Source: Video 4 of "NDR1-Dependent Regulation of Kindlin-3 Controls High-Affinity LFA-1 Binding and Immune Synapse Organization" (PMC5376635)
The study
The authors study how mouse T cells use the integrin LFA-1 to bind its ligand ICAM-1 in the immunological synapse, the contact a T cell makes with an antigen-presenting surface, and test what signalling by the small GTPase Rap1 does there. The antigen-presenting cell is replaced by a glass-supported lipid bilayer carrying ICAM-1 and ovalbumin peptide-MHC.

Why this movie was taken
It follows active Rap1 and single ICAM-1 molecules together in a living cell. A naive OT-II CD4 T cell expresses a GFP-tagged Rap affinity probe (RalGDS-RBD, green), which binds GTP-loaded Rap. Red is sparsely dye-labelled ICAM-1 in the bilayer; slow sampling favours molecules held in place over freely diffusing ones. Peptide-MHC is not shown. Single panel, TIRF microscopy of the contact plane, one frame every 5 s for 15 min (clock in min:s). Field 10 × 10 µm. Time since the cell was added is not stated.

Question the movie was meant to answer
How is active Rap1 distributed over the contact through time, and where do ICAM-1 molecules stop relative to it?

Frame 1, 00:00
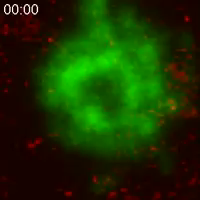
A naive OT-II T cell is pressed against a bilayer that stands in for an antigen-presenting cell, and its active Rap1 is already arranged as a ring. In T cells generally, peptide-MHC engages the T cell receptor, and downstream exchange factors load Rap1 with GTP. Rap1-GTP, through effectors such as RIAM and RAPL and with talin and kindlin-3, helps LFA-1 extend and bind ICAM-1, while actin flow loads the bond. Mature synapses often gather receptors centrally, surrounded by an LFA-1 ring. The movie tests whether ICAM-1 is held where Rap1 is active.

Here the RBD probe forms an uneven ring, strongest on its inner side, around a dim centre roughly 2 µm wide. Weaker signal spreads to the periphery and into an extension leaving one side, so the cell has probably been in contact long enough to polarise radially. The probe is also soluble, so a centre lifted off the bilayer, or lying under an organelle, would look dim too.

Labelled ICAM-1 appears as sparse spots, mostly outside the cell and along one flank, with only a few faint ones over the ring and almost none in the centre. One frame cannot tell a held molecule from a passing one; that requires spots that persist.

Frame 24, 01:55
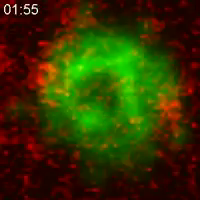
The T cell keeps active Rap1 in a ring while its edge remodels. Through nearly two minutes the RBD probe stays concentrated around the same dim centre, although the strongest arcs along the inner rim shift, now lying on two sides. Rap1 cycles between GTP and GDP, so a pattern this durable is probably maintained by continuing local activation balanced by GAPs, rather than left over from an initial pulse. Meanwhile the broad extension seen at the start fades, and weak lobes come and go elsewhere on the periphery, as expected of an actin-driven edge that is still probing.

ICAM-1 twice appears as one bright, compact spot on the inner rim, at 00:25 on the tail-facing side and at 00:35 on the far side, each for a single sample. These are the first hints of ICAM-1 pausing where Rap1 is active, but neither lasts. It also enters the centre by 00:20, so its earlier near-absence there was not lasting exclusion. At 01:30 and again at 01:55 ICAM-1 thickens over the contact more than over bare bilayer, nearly vanishing in between. The two dense edge clusters of 01:55 are candidates for LFA-1 capture only if they persist.

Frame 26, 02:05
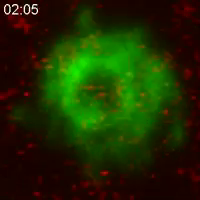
The ICAM-1 clusters at the two opposite edges fail the persistence test: both are gone within 5 s, along with most of the signal on nearby bare bilayer. They were therefore probably not stable LFA-1 adhesions. Freely diffusing ICAM-1 would cross microns between samples, but a loss this widespread also fits a change in image quality or focus.

As that background falls, spots stand out for one sample over the Rap1 ring, especially its outer flank, then thin out again. This could reflect brief LFA-1 binding where Rap1 is active, but no individual molecule can be followed convincingly. A few spots also lie in the dim centre and along its rim.

Active Rap1 keeps its ring, with the strongest signal now along one flank of the inner rim. At the periphery, the probe fills a narrow finger that then fades, while two small lobes stay in place. The T cell is probably still probing with actin-driven protrusions around a stable contact, although probe in a process could partly be soluble.

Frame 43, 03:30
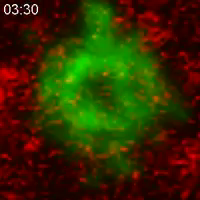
The T cell keeps its Rap1 ring while building one real protrusion. The small lobe beside the ring lingers for about a minute, then in the last half minute widens into a process over 1 µm across, joined to the ring and reaching the edge of the field. Other peripheral lobes stay small or change shape. Actin polymerisation probably drives this outgrowth. Rap1 can promote protrusion in other cells, but soluble probe in a newly flattened process would look similar.

Along the inner rim, active Rap1 stays strongest on one flank throughout, while the opposite flank weakens and partly recovers. That suggests locally sustained activation, or closer membrane apposition there.

ICAM-1 spots dwindle, surge, thin and surge again, most strongly now on bare bilayer. Cell-independent diffusion, or changing focus or contrast, therefore explains most of the change. Spots do lie over the ring and along the new process, with few in the centre, but none can be traced as held by LFA-1.

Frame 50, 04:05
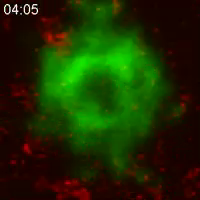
The T cell now concentrates active Rap1 in two arcs of the inner rim, either side of the base of the process it just built. The arc on the long-favoured flank persists. Its partner stands out by 03:40, dims, then recovers by 04:05, while the arc opposite the process is steadier but weaker. The dim centre stays put, so activation is probably being retuned locally within a stable ring, although closer membrane contact could also brighten the probe.

The process narrows and fades over about 30 s, with patches left near its end. It is probably retracting or lifting off. A side extension also shrinks to an isolated patch, while a tail opposite the process holds its place, so peripheral contacts turn over faster than the ring.

ICAM-1 briefly clusters over one flank of the ring at 03:55, then along the opposite inner rim at 04:00. Both clusters vanish within one sample, too briefly to show lasting LFA-1 capture. A cluster beside the tail lasts two samples but is mostly off the cell, so persistence alone does not prove binding.

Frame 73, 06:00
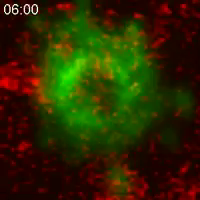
The T cell maintains its central Rap1 ring while replacing contacts around it. The long-favoured arc of active Rap1 persists throughout; its partner weakens and recovers. A third patch brightens on the opposite inner rim near 04:45, spreads along it by 05:00, then subsides. The dim centre remains, so local Rap1 loading or membrane apposition probably varies within a stable contact geometry.

The main process fades, then re-forms by 05:00 and narrows. The side extension briefly regrows before leaving an isolated patch. The opposite tail, earlier described as stable, thins and loses its visible link to the ring, consistent with actin-driven probing or local lifting.

ICAM-1 spots enter the centre and ring, largely vanish at 05:40, then return there and at the flank by 06:00. Meanwhile, signal recurs at nearly one place on bilayer beside the cell, perhaps immobile ICAM-1 or a bilayer defect. Fixed position alone therefore cannot establish LFA-1 binding.

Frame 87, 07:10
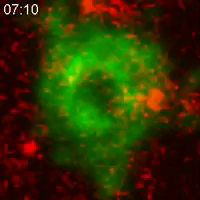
The T cell now shows its best candidate so far for ICAM-1 held by LFA-1. A bright ICAM-1 spot appears on the active-Rap1 ring, just outside its inner rim, at 06:15 and is still there at 07:00, in ten consecutive samples. It stays within about 0.3 µm of its mean position for at least 45 s, even as other ICAM-1 signal clears, which free diffusion does not explain. It briefly stretches outward at 06:50, probably as a second spot joins it, breaks into weaker signal at 07:05 and is gone by 07:10.

A spot in a small lobe at the cell edge at 06:10 is probably a separate molecule or cluster. Reaching the ring by 06:15 would need about 0.4 µm/s, several times the 0.09 µm/s actin flow measured in other spreading T cells (PMC5778112). The larger spot nearer the edge at 07:10 is probably another arrival too.

An aggregate remains possible, because a spot on bare bilayer also stays put from 06:40 to 07:10.

The ICAM-1 spot stops on the weaker side of the ring, on fairly strong but not peak probe signal, while Rap1 remains strongest on its long-favoured arc, so capture need not follow peak activity. The tail rejoins the ring and broadens at its base, probably by renewed spreading.

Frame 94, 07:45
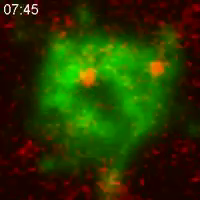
The T cell now holds ICAM-1 at the inner border of its active-Rap1 ring, giving a stronger candidate for LFA-1 capture than the earlier one. At 07:15 an ICAM-1 spot lies at the end of the long-favoured arc; by 07:20 one sits about 0.8 µm away, where the arc meets the dim centre. It then stays within roughly 0.1 µm through 07:45, far too still for free diffusion. If it is one object, LFA-1 was probably carried along by actin flow, then stalled where that flow slows.

Here the stop is beside peak Rap1 activity but just off it, unlike the earlier spot on the weaker flank. The off-cell spot also persists through 07:40, so an immobile aggregate is not excluded. The edge spot of 07:10 vanishes within 5 s, and another at the outer ring appears only at 07:45.

Active Rap1 strengthens on the tail-facing inner rim around 07:30, then by 07:45 looks patchier and spreads outward, perhaps through local redistribution or altered apposition.

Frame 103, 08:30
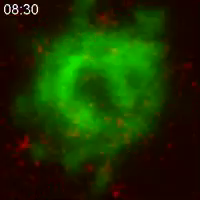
The T cell loses both of its ICAM-1 capture candidates while active Rap1 persists, so active Rap1 alone does not keep ICAM-1 in place. The inner-rim spot lasts about 30 s, to 07:50, shifting a few tenths of a micron in its last sample. The outer-ring spot stays put from 07:45 to 07:50, so it too was briefly held. Both are gone by 07:55, when ICAM-1 is instead gathered on the opposite inner rim, itself for one sample. LFA-1 may have released them, but dye bleaching would look the same. ICAM-1 recurs at nearly one place off the cell through 08:30, so an aggregate remains possible, while the cluster over the ring at 08:20 does not last.

Active Rap1 evens out around the dim centre by 08:15; by 08:30 the long-favoured arc is again a strong, continuous band.

The tail, still joined at 08:20, thins and fades by 08:30. Away from it, one process extends, and a finger becomes an isolated patch that widens, probably as actin-driven spreading shifts sides.

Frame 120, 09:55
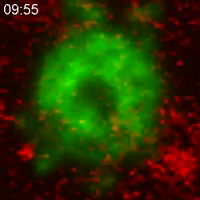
The T cell loosens its long-favoured arc of active Rap1 without losing the ring. The arc is continuous at 08:45, contracts by 09:25 to a bright patch at one end, with a second patch on the tail-facing inner rim, then lengthens again at 09:40. By 09:55 the probe is more evenly spread in mottled patches, so Rap1 loading or membrane apposition is probably being redistributed around the same dim centre.

ICAM-1 gathers over the ring three times, each for one sample. It overlaps the favoured arc at 09:00, though with a wider surge, and has left by 09:05. At 09:30 it clusters on strong probe signal beside that arc, while the bilayer stays nearly clear, the most tempting of the three, but it is gone at 09:35. At 09:45 it spreads over both sides of the ring more densely than over the bilayer, then disappears within 5 s. LFA-1 could be binding briefly and repeatedly, but nothing here is held. The densest cluster at 09:55 lies on bare bilayer. The recurring off-cell ICAM-1 signal stays within about half a micron, still suggesting an aggregate or bilayer defect.

The contact broadens beside the tail by 09:25, then shrinks to a finger by 09:55, while the tail itself remains faint. Probably actin-driven spreading was followed by retraction or lifting.

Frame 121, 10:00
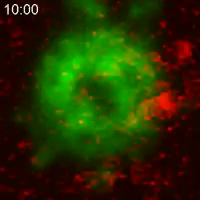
The T cell may be holding a small ICAM-1 spot at the inner rim of its active-Rap1 ring. The spot lies in a Rap1-positive patch bordering the dim centre and moves less than about 0.1 µm between 09:55 and 10:00. Free diffusion would usually carry a molecule much farther in 5 s, so LFA-1 binding is plausible, but two samples do not rule out chance replacement or an aggregate.

The dense ICAM-1 cluster on bare bilayer disappears, and another appears at the cell edge, with a band reaching over the ring's outer flank. If they were the same object, it moved nearly 3 µm in 5 s, several times faster than typical synaptic actin flow. Separate, transient ICAM-1 accumulations are more likely, and this overlap is not yet evidence of capture.

Active Rap1 gathers into stronger patches on two parts of the inner rim, while the dim centre persists. That probably reflects renewed local loading or closer membrane apposition.

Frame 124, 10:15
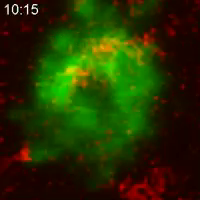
The T cell brings ICAM-1 over a broad stretch of active Rap1, but in this form for a single sample. At 10:15 ICAM-1 lies in a band over one side of the ring and in a patch where the brightest Rap1 arc meets the dim centre. A cluster had appeared at the neighbouring edge at 10:10, and some signal remains there. Inward transport of that cluster to the band would require roughly 0.4 µm/s, faster than typical synaptic actin flow, so separate arrivals are more likely. Capture by LFA-1 is possible, but needs persistence.

The inner-rim spot proposed at 10:00 is gone from its place by 10:05, so its candidacy weakens. The finger beside the tail now reaches the place where off-cell ICAM-1 has recurred for more than five minutes, and ICAM-1 stays there from 10:05 to 10:15 within a few tenths of a micron. Because it was there before the finger arrived, an aggregate or bilayer defect is likelier than an adhesion the finger has made.

Active Rap1 is fairly even around the ring at 10:05, then by 10:15 weakens on the tail side while the brightest arc persists, probably through local deactivation or lifting.

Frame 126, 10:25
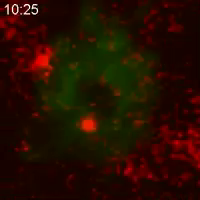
The T cell probably has not switched off its Rap1 in this interval, although the RBD probe signal collapses everywhere within 5 s. Inner rim, outer ring, processes and even the dim centre all fall to about 30% of their level, with the pattern kept. Rapid GAP-driven hydrolysis could release the probe, but so equal a loss better fits reduced GFP excitation or exposure than local lifting. ICAM-1 spots stay sharp, so gross defocus is unlikely. Prompt recovery would favour an imaging cause.

The overlap seen at 10:15 only partly persists. The ICAM-1 band over the ring is mostly gone at 10:20, while ICAM-1 at the inner rim then lies about 1 µm along the favoured arc, squarely on peak Rap1 activity. By 10:25 that is gone too, and a compact, bright ICAM-1 spot sits on the tail-facing inner rim, about 2 µm away. It is probably a separate arrival, and a new candidate for LFA-1 capture. Another bright cluster appears just outside the cell edge.

ICAM-1 at the tip of the finger beside the tail stays within a few tenths of a micron but weakens.

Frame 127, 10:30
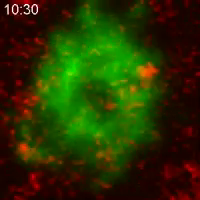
The T cell almost certainly kept its Rap1 active through the apparent collapse at 10:25. Within 5 s the RBD probe is bright again across the ring, periphery and processes, around the same dim centre. One inner-rim arc, still faintly visible during the dip, is again the brightest. Whole-contact GTP hydrolysis followed by reloading in the same pattern is unlikely this quickly, so an imaging dip is the better explanation, although a brief lift of the membrane remains possible.

The compact ICAM-1 spot on the tail-facing inner rim is gone after one sample, so it no longer supports lasting LFA-1 capture. A new cluster lies over the outer ring, across the centre from the brightest Rap1 arc, and needs persistence.

ICAM-1 at the tip of the finger beside the tail has brightened without moving, and Rap1-positive membrane now overlaps it. LFA-1 could bind it there, but ICAM-1 marked this same place long before the finger reached it, so its stillness does not show capture; an aggregate beneath the finger fits better.

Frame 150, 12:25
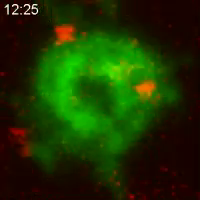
The T cell now gives its strongest evidence that ICAM-1 is held where Rap1 is active. ICAM-1 lies on the long-favoured arc of the inner rim in all fifteen samples from 10:50 to 12:00, at least 70 s, on some of the brightest probe signal in the contact. By 12:05 it is gone although the arc stays bright, so release by LFA-1 or dye bleaching, rather than loss of Rap1 activity, probably ended it. In cell-free bilayer most ICAM-1 would have diffused away between samples.

The ICAM-1 spot is held loosely. After starting farther along the arc it shifts back and forth over about 1 µm, along the arc rather than steadily inward, so it is not simply riding centripetal flow. At 11:40 two spots lie side by side, so at least two molecules or clusters probably share this zone, perhaps unbinding and rebinding LFA-1. An aggregate bound at several points would look similar. A band across the opposite inner rim at 11:30 is gone by 11:35.

At 12:25 active Rap1 forms a smoother ring, strongest on the favoured arc and on its partner across the base of the fading process opposite the tail. The tail is re-formed from 10:50. A wedge spreads from the flank opposite the favoured arc at 11:20 and has shrunk by 12:10.

ICAM-1 at the finger tip recurs at its old place, by 12:25 mostly outside the probe, favouring an aggregate. Of the clusters at 12:25, one has lain near the edge since 12:15; the other is new.

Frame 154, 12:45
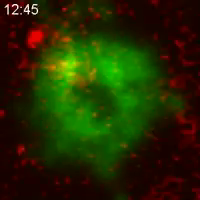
The T cell gathers ICAM-1 over its strongest active-Rap1 patch at 12:45, but this does not yet show LFA-1 capture. ICAM-1 forms a ragged band from the cell edge to the inner rim, in one sample, while spots surge across bare bilayer too. Five seconds earlier nearly all ICAM-1 signal was absent, on and off the cell, although the RBD probe stayed bright. Unbinding could not clear bare bilayer, so changing ICAM-1 detection or contrast probably drives these swings.

Of the two bright 12:25 clusters, the one over the outer ring is gone by 12:30. The edge cluster, if one object, wanders outward onto bare bilayer, ending about 1.5 µm away. That opposes centripetal actin flow, so a mobile aggregate is likelier than an LFA-1-bound molecule.

Active Rap1 stays strong along the favoured arc through 12:40, then weakens toward the tail side by 12:45, leaving bright patches on either side of the inner rim. Local deactivation or lifting could explain this; the dim centre persists.

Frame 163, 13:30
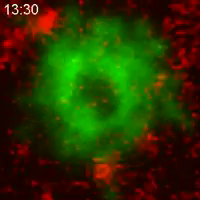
The T cell does not keep the ICAM-1 gathered at 12:45: the overlap with its strongest active-Rap1 patch is gone by 12:50, so lasting LFA-1 capture is not supported. ICAM-1 later recurs along the same flank of the inner rim, most clearly at 13:20 when little else lies over the ring. As the rim is nearly clear of ICAM-1 at 13:00, repeated brief binding remains likelier than one held molecule. The belt over the outer ring at 13:10 comes with a surge on bare bilayer and has largely cleared by 13:20.

The bright off-cell ICAM-1 cluster, if one object, wanders outward, then returns about 1 µm between 13:15 and 13:20, further favouring a mobile aggregate.

Active Rap1 reconnects its inner-rim patches into a nearly continuous ring by 13:30, probably through local reloading or closer apposition. The edge extends lobes beyond it, while a thin process breaks up. ICAM-1 appears over that process only at 13:30, so adhesion there is untested.

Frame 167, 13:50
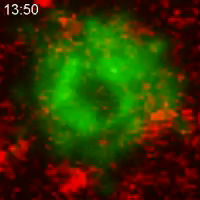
The T cell retains faint ICAM-1 on a strong active-Rap1 arc while most of the surrounding bilayer clears. At 13:35 small spots lie on both sides of the inner rim; at 13:40 signal remains on one side within a few tenths of a micron. That fits brief LFA-1 holding, but the spots are weak and a surge across cell and bilayer at 13:45 ends any tracking. By 13:50 most bright ICAM-1 lies at or beyond the edge; the band over one peripheral flank is new and needs persistence.

Active Rap1 forms a nearly closed rim through 13:40, then opens by 13:50 into two stronger arcs, probably through local deactivation or lifting around the lasting dim centre.

ICAM-1 over the thin process is gone by 13:35, arguing against stable adhesion there. The process itself rejoins the contact, then fades by 13:50, so its break-up was reversible. The bright off-cell cluster drifts outward, still fitting a mobile aggregate.

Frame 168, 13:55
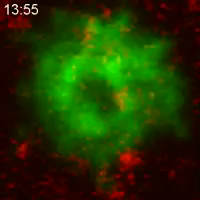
The T cell gathers ICAM-1 at the inner border of its active-Rap1 ring just as the signal on bare bilayer falls, so a general surge does not explain this overlap. ICAM-1 forms a patch about 1 µm long where one end of a strong Rap1 arc meets the dim centre, beside peak probe signal rather than on it. That fits LFA-1 holding ICAM-1 at the rim, but it is one sample so far.

The peripheral band of 13:50 is gone, so it was not lastingly captured. Carrying it to the rim would need over 0.4 µm/s, faster than typical synaptic actin flow, so the patch is probably a separate arrival.

Active Rap1 again surrounds the centre more completely, with patches along the rim and fuller peripheral signal, probably from local reloading or closer apposition. The faded thin process becomes visible again with a few ICAM-1 spots along it. A bright ICAM-1 cluster appears at the nearby cell edge, while the larger off-cell one disappears; nearly 3 µm separates them, so identity is uncertain.

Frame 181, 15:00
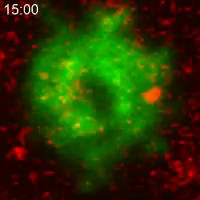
The T cell ends the movie with ICAM-1 gathered over the long-favoured flank of its active-Rap1 ring, after two earlier visits that did not last. ICAM-1 clusters there at 14:35 while the bilayer is nearly clear, thins at 14:40, and by 14:45 lies mainly in the centre and on the other side of the ring. It partly returns at 14:50 during a rise on bare bilayer, is almost absent at 14:55 and is numerous again at 15:00. LFA-1 may be catching ICAM-1 repeatedly and briefly in this Rap1-positive zone, but none of these spots is shown to be held, and the final gathering is one sample long.

The inner-rim patch of 13:55 is gone by 14:05, so it was not lastingly held. A very bright ICAM-1 cluster, about 0.8 µm wide, lies over the weaker outer ring only at 15:00. It is no larger than the spots held on the ring earlier, so size does not separate a bound molecule from an aggregate here.

The RBD probe evens out by 14:30, then strengthens along the rim and becomes patchier, strongest now on the arc across from the long-favoured one, so the ICAM-1 does not gather at peak Rap1 activity. The dim centre lasts throughout, so the cell probably sustains local Rap1 activation while LFA-1–ICAM-1 contacts turn over. The thin process loses its ICAM-1 by 14:05 and fades by 15:00.

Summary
In T cells generally, receptor signalling loads Rap1 with GTP, and Rap1-GTP with talin and kindlin-3 helps LFA-1 bind ICAM-1 while actin flow loads the bond. Here the T cell already has a ring of active Rap1 at 00:00 and keeps it to 15:00 around a dim centre roughly 2 µm wide. Within the ring, activity shifts between arcs of the inner rim: one flank leads for about the first nine minutes, its partner across the centre matches it from about 10:00 and is usually the stronger from about 11:00 to the end. Local GEF and GAP activity probably maintains this pattern. The dip at 10:25, to about 30% everywhere, reverses within 5 s, so it is probably an imaging dip. Peripheral processes extend, fade and re-form faster than the ring changes. Most ICAM-1 passes in single samples, but three times it stays on or beside the inner rim: for at least 45 s from 06:15, about 30 s from 07:20, and at least 70 s on the favoured arc from 10:50 to 12:00.

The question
Largely answered for this cell. Active Rap1 forms a lasting ring, strongest near its inner border, with weaker peripheral signal and a dim centre. The longest-held ICAM-1 stops in that inner-border zone. The longest stop lies on nearly the brightest Rap1 signal (10:50–12:00); the others lie on the weaker flank (06:15–07:00) and at the edge of the dim centre (07:20–07:50). Bright spots stay on the ring for up to fifteen samples in a row, far longer than expected if their sightings were shuffled in time. This supports LFA-1 capture within the Rap1-positive zone, not always at its peak, and ICAM-1 leaves while Rap1 stays active. However, ICAM-1 also recurs at one fixed place off the cell from about 04:30 and forms a wandering cluster at the edge after 12:15. Aggregates therefore cannot be excluded, and three events in one cell do not show that Rap1 causes the capture.

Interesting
First, the dim centre outlasts every rearrangement of the rim. It could be a central domain with little Rap1-GTP, or membrane lifted from the bilayer. In the companion movie of this same cell pMHC is also sparsest there, so this is not a centre filled with pMHC. Its persistence is certain, its cause is not. A membrane marker imaged with the probe, plus interference reflection microscopy, would help.

Second, the ICAM-1 on the favoured arc moves back and forth along the arc rather than steadily inward. LFA-1 may rebind it within a zone where actin flow has slowed, or a multivalent aggregate may be tethered loosely. I am confident of the dwell, less so of single-molecule identity. Faster tracking with an actin marker, and LFA-1 blockade, would test this.

Third, bright ICAM-1 clusters recur on the flank across from the favoured arc, at 07:10 and 10:00 at the edge and over the outer ring at 10:30, 12:25 and 15:00, none seen for more than one sample. Passing aggregates or brief adhesion could explain them. Confidence in adhesion is low. Cell-free bilayer controls at the same 5 s sampling would help.

